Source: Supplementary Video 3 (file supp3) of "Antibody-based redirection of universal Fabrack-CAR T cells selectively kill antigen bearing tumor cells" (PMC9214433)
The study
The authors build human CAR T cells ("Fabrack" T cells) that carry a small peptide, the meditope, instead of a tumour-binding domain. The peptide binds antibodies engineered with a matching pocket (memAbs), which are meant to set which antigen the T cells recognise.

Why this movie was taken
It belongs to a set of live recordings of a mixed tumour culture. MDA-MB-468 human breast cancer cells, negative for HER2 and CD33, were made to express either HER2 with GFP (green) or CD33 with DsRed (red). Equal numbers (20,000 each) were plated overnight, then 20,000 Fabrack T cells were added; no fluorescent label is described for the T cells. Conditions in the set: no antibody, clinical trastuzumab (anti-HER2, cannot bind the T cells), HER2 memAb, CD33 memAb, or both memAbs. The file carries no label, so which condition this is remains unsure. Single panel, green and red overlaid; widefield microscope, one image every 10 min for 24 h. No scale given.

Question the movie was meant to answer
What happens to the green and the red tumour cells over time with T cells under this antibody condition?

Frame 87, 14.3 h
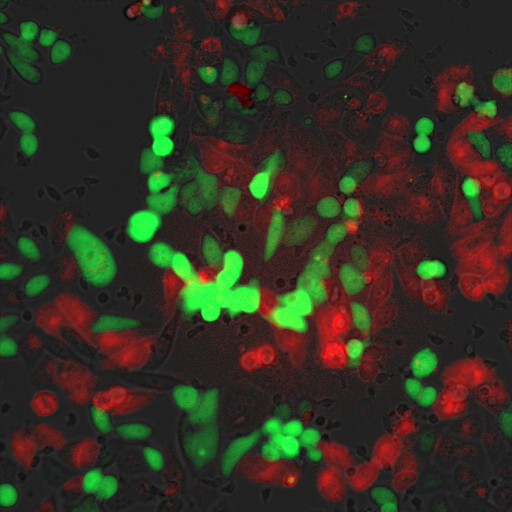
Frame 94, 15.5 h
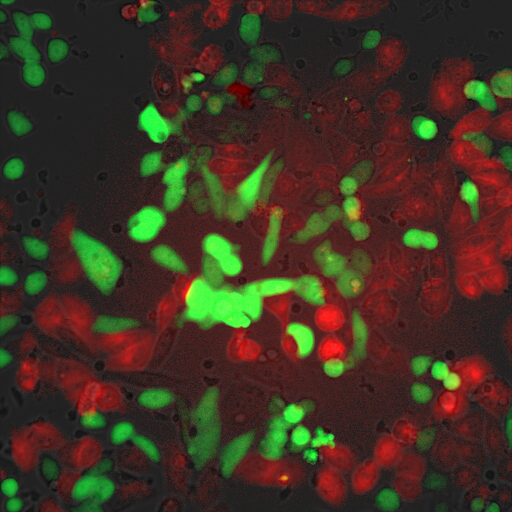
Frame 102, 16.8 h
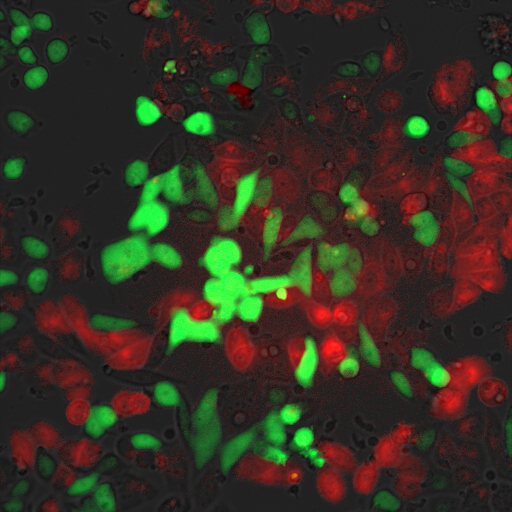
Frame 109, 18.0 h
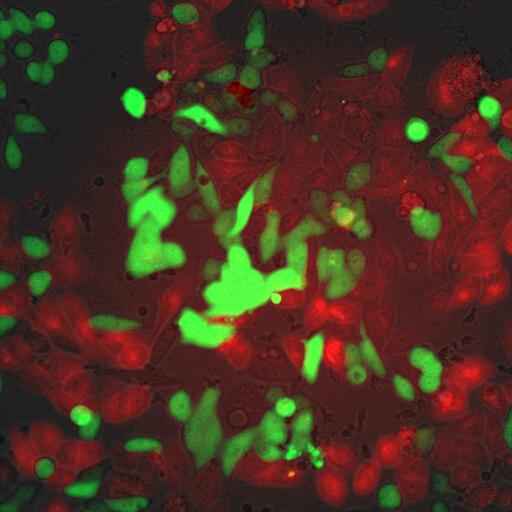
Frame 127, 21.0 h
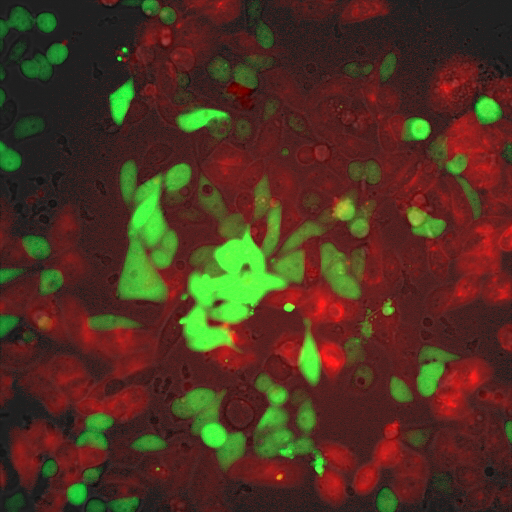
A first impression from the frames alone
DsRed debris from a dying CD33 cell may be taken up by HER2 neighbours. Seen: a granular DsRed clump sits among HER2 spindles at 14.3 h, becomes smaller granules by 16 to 18 h, and orange puncta then overlap the GFP of the adjacent HER2 cell from about 19 h to 23.2 h, moving little. Established: epithelial and tumour cells can clear apoptotic neighbours. Inference: HER2 cells may be acting as phagocytes; this would move DsRed, and perhaps CD33, between the two antigen populations and blur a two-colour killing readout. Overlap in widefield is the simple alternative.

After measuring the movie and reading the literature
Red debris beside green tumour cells, uptake unproven
At one site in one movie, a dying red tumour cell breaks up against two green neighbours and tiny red specks later appear over one of them, but these flat images cannot tell whether the specks are inside the cell or only above or below it.

The tests that would prove uptake (depth sections, a lysosome dye, surface CD33) cannot be run on this file, and whether specks travel with the cell could not be decided. What follows is one site: one dying red cell and two green neighbours.

The movie is the clinical trastuzumab control; its frames match that row of Figure 5C. The T cells should not be armed here, and why this cell died is unknown.

The observation is real. A flat red CD33 cell condenses at 13.7-14.2 h, splits into two clumps, and from 15.2 h breaks into granules on the tip of a green spindle and on a second green cell. Specks then lie over the spindle: 1 in 11 frames up to 16.5 h, 32 across 14 of 14 frames from 17.2 to 21.5 h, 5 in 7 frames afterwards. Noise peaks in the same tube also rose, from 1 in 11 frames to 14 in 14, so the net rise is about 1.3 specks per frame. Matched tubes in other green cells mostly averaged below one, though single tubes reached 3 to 5. The second green cell shows vesicles that persist until it rounds up, but they are bright in brightfield and often in green too, so they need not be DsRed.

Delay and later loss suit uptake and digestion. Several results go against it. One blob turns from red to tan when it lies over a green cell and is red again outside it, so colour overlap alone makes orange. The largest red body sits on the spindle tip for over 5 h without going in. Specks also rise over the red flanks, from 0-0.35 to 2-5 per 1000 pixels, and in distant red tissue. Flank specks stay while spindle specks decline, a weak point in favour of uptake.

No other movie proves it: 0 of 4. Red-on-green overlap is seen in both that I viewed closely; automatic counts are spoiled by noise.

The paper reports no uptake in the text found and plots only area per colour. Blurring of that readout is untested; trastuzumab areas stay near 100%. CD33 and DsRed are separate proteins (T2A), so red specks say nothing direct about antigen transfer.

Engulfment of dead neighbours by non-professional cells is established (PMC6695441; MCF7 entosis, PMC5505699). Only the setting would be new. I put uptake of some DsRed at this site at 0.4.

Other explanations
1. Debris above or below the GFP cells, seen in projection: shown for 1 blob (frames 108-119), fits the tip cap and the rise over red flanks; about 0.35.
2. Granules of living CD33 cells overlapping the thin spindle: living CD33 cells are granular and flank puncta rise; against, spindle puncta were nearly absent at 72-100 with flat red cells alongside; about 0.1.
3. Autofluorescent or phase-bright vesicles of the HER2 cells: second-cell vesicles are bright in brightfield and partly green, and some spindle puncta are also brighter in green; likely for part of the second cell; about 0.1 as the whole account.
4. Compression and chroma noise: negative peaks 14 in 14 frames in the same tube; could account for roughly half the spindle counts, not for specks seen by eye in consecutive frames; about 0.05.
5. Antibody- or T-cell-driven uptake: no evidence; clinical trastuzumab has no meditope site and targets HER2, not the dying CD33 cell.

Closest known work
Nearest opened: PMC6695441 (passages): red and green labelled cultures in which live cells engulf heat-killed cells of the other colour; all 21 normal lines; cancer-cell phagocytosis described as long known. Same: two-colour uptake of dead neighbours by non-professional cells. Differs: normal cells, confocal proof, whole necrotic cells. Left as new: only the setting (MDA-MB-468, CAR T mixed-culture control) and only if uptake is real.
PMC5505699 (opened, passages): adherent MCF7 breast cancer cells internalise mitotic neighbours; whole live cells.
Not opened, abstract openings only: PMC13181137 (prostate epithelium engulfs apoptotic neighbours), PMC3409234 (LIP-expressing cells engulf neighbours), PMC13761624 (vesicle antigen transfer and CAR T killing in glioblastoma).
Searches found no report in MDA-MB-468 or a CAR T two-colour assay; they cover titles and abstracts only.

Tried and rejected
Whole-field puncta counts in five movies: negative peaks equalled or followed positives. Automatic spindle mask: failed at frame 102, replaced by hand-placed tubes. Vesicle against cell centroid in the second GFP cell: cell too still. Co-motion of spindle puncta: not computed. Yellow round cell near x 345, y 215: lasting red on GFP, but red extends beyond its edge, so not used. CD33 memAb close views: piled cells in several focal planes, no clean case.

